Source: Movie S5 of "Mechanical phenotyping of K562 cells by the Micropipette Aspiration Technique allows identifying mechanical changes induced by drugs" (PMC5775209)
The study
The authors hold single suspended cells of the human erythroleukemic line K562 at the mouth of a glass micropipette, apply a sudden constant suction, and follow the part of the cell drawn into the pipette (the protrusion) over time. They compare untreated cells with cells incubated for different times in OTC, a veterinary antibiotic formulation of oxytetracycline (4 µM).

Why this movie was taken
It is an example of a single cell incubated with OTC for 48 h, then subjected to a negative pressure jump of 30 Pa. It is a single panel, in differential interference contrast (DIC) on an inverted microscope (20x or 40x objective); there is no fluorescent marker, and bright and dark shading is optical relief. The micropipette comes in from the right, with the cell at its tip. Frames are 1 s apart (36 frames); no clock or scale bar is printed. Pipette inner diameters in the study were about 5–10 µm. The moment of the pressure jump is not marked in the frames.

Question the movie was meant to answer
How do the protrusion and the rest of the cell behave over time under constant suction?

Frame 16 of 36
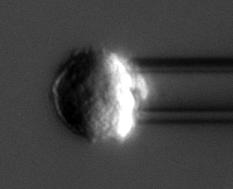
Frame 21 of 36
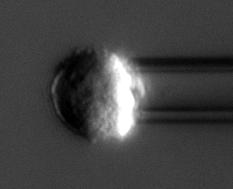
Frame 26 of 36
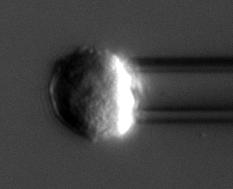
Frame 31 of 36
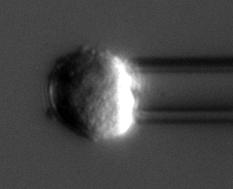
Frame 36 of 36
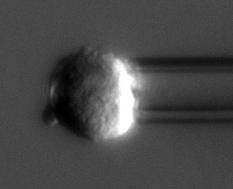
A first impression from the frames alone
Far cortex yields twice in sequence: broad bulge during late withdrawal, then a compact probable bleb once withdrawal has nearly stopped. Frames: a broad shoulder bulge grows to about frame 28 and then holds. A small knob starts on the other side of the pole at about frame 28-29, stays attached, grows to about 0.4 of the bore and slows after about frame 33. Knowledge: blebs form where membrane detaches from cortex or the cortex ruptures under internal pressure. Inference: the bulge may take up cytoplasm from the cap, but the knob starts when almost no more is arriving, so it needs persistent or rising pressure or a newly weakened cortex. Cytoplasm displaced by passive recoil explains the bulge more easily than this late knob. The two shapes suggest two modes of yielding, a soft cortex patch and then local detachment. Rolling could mimic the bulge, and an attached particle could mimic the knob.

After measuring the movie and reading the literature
Treated cell buds a bleb as tongue retracts
In one filmed drug-treated leukemia cell that pulled its sucked-in tongue back toward the pipette mouth, the far side first swelled slightly on one flank and then, within about five seconds, budded a small bubble-like bleb on the other, an ending the authors themselves describe for this movie.

This rests on one cell, and the tests that would settle the cause (markers, blebbistatin, 3D imaging, more retracting cells) cannot be run on this movie. A K562 cell treated for 48 h is held under suction, yet its aspirated cap withdraws: the tip moves from x=164 to 151 px by frame 28 and one pixel more by frame 36. Does the far side then give way twice, in two ways?

The late knob is real. From frames 28-29 a dark lobe rises at one fixed place near the far pole, reaches most of its size by frame 33 and slows, ending about 10-13 px high under five different corrections for body movement, roughly 0.35-0.4 of the bore. The pipette is still and focus changes little. A drifting speck was too small and 95 px away one frame before the knob was visible. Growth in place over seconds is what blebs do; K562 blebs are reported to take some 10-20 s.

The shoulder is weaker than described. The raw outline rises 7-8 px, but the body shifts as the cap comes out. After correction 2.8-4.7 px remains, depending on the window, and it falls to 1.2-3.4 px while the knob grows, in five of five windows. So it does not hold. Out-of-plane roll is not excluded, and the start of slow outward movement on the knob side varies between frames 11 and 26 with the correction. A small bump at the far pole in frames 4-13 also vanishes.

The inference from timing fails. The knob holds about 0.24% of the cell's volume, or 0.04 px of radius, so it needs no cytoplasm from the cap and does not show rising pressure. Two modes of yielding are untested; the shoulder may be a broad bleb or partly recoil.

None of the five other movies shows an outside knob forming in this way, but none retracts like this, so repetition is untested. The one untreated cell stays round. One treated cell starts with a similar knob that fades under suction, which speaks against a special tie to retraction.

The authors already state the central event: the protrusion retracts 'and at the end blebs are formed on the external portion of the cell', explained by myosin tension and weaker membrane attachment. The figures viewed plot only protrusion length, class percentages or a schematic. What is left as new is the order and the shoulder's subsidence in a single cell: a small detail.

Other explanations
1. Attached debris for the knob (about 7%). For: a speck drifts toward the cell beside the pipette in frames 22-28. Against: it is 2-3 px, at x=146 in frame 28, about 95 px from the knob site, moving at most about 30 px per frame, while the knob is visible at frame 29 and grows in place.
2. Pre-existing bump rolled into profile, for the knob (about 8%). For: upward texture motion early and an earlier pole bump. Against: interior motion over frames 29-36 is about 1 px while the knob grows 8-10 px.
3. Roll or recoil making the whole shoulder (about 30%). For: correction removes a third to 60% of it, and the amount depends on the window. Against: 2.8-4.7 px remains in 5 of 5 windows and then subsides. Out-of-plane roll is not excluded; relief contrast makes tracking under-read it.
4. Shoulder is a broad or out-of-focus bleb, one mode twice (about 30%, overlaps the best reading). For: both are dark lobes outside the bright rim, which recedes on both flanks. Against: no neck, slower rise.
5. Focus or light drift (under 5% for the knob).
6. Change of pressure or bath flow: the speck speeds up from about 5 to 30 px per frame at frames 26-27, just before the knob; unexplained, could be a faster stream or a skipped interval. Not testable without a pressure trace.

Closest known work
PMC5775209 (opened in part, source): same movie, external blebs at the end of retraction stated in the legend; what is left is only the order, the few-second kinetics and the shoulder's subsidence, in one cell. PMC5709380 (opened in part): K562 blebs with micropipette-measured tension; modelled threshold about 22 Pa for a 2.63 um weak patch; blebbing about 10-20 s. Same cell line and order of time; differs in cytochalasin D induction on cells not described as retracting from a pipette. PMC4255193 (opened in part): aspirated stem cells bleb inside the pipette at 0.755 kPa and 8-10% retract late; other cell type, the two not linked in the passages read. PMC5532237 and PMC3989058 (abstracts only): bleb site follows geometry; contractile pressure drives blebs. The Brugues model is known here only through the source paper.

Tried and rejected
Particle landing as the knob: rejected by tracking. Focus drift and repeated frames: rejected for the knob. Shoulder starting at frame 12: raw contours only; correction puts it at 17-22. A single corrected value for the shoulder (3.3 px): replaced by the range over five windows. Late pressure rise from the volume argument: rejected, knob is 0.24% of cell volume. Circle fits in S3b and the first frame of S2 were unreliable (wrong centre or filaments) and were not used. Dense optical flow drifted in blank background and was used only qualitatively; block matching in relief contrast is biased toward zero.

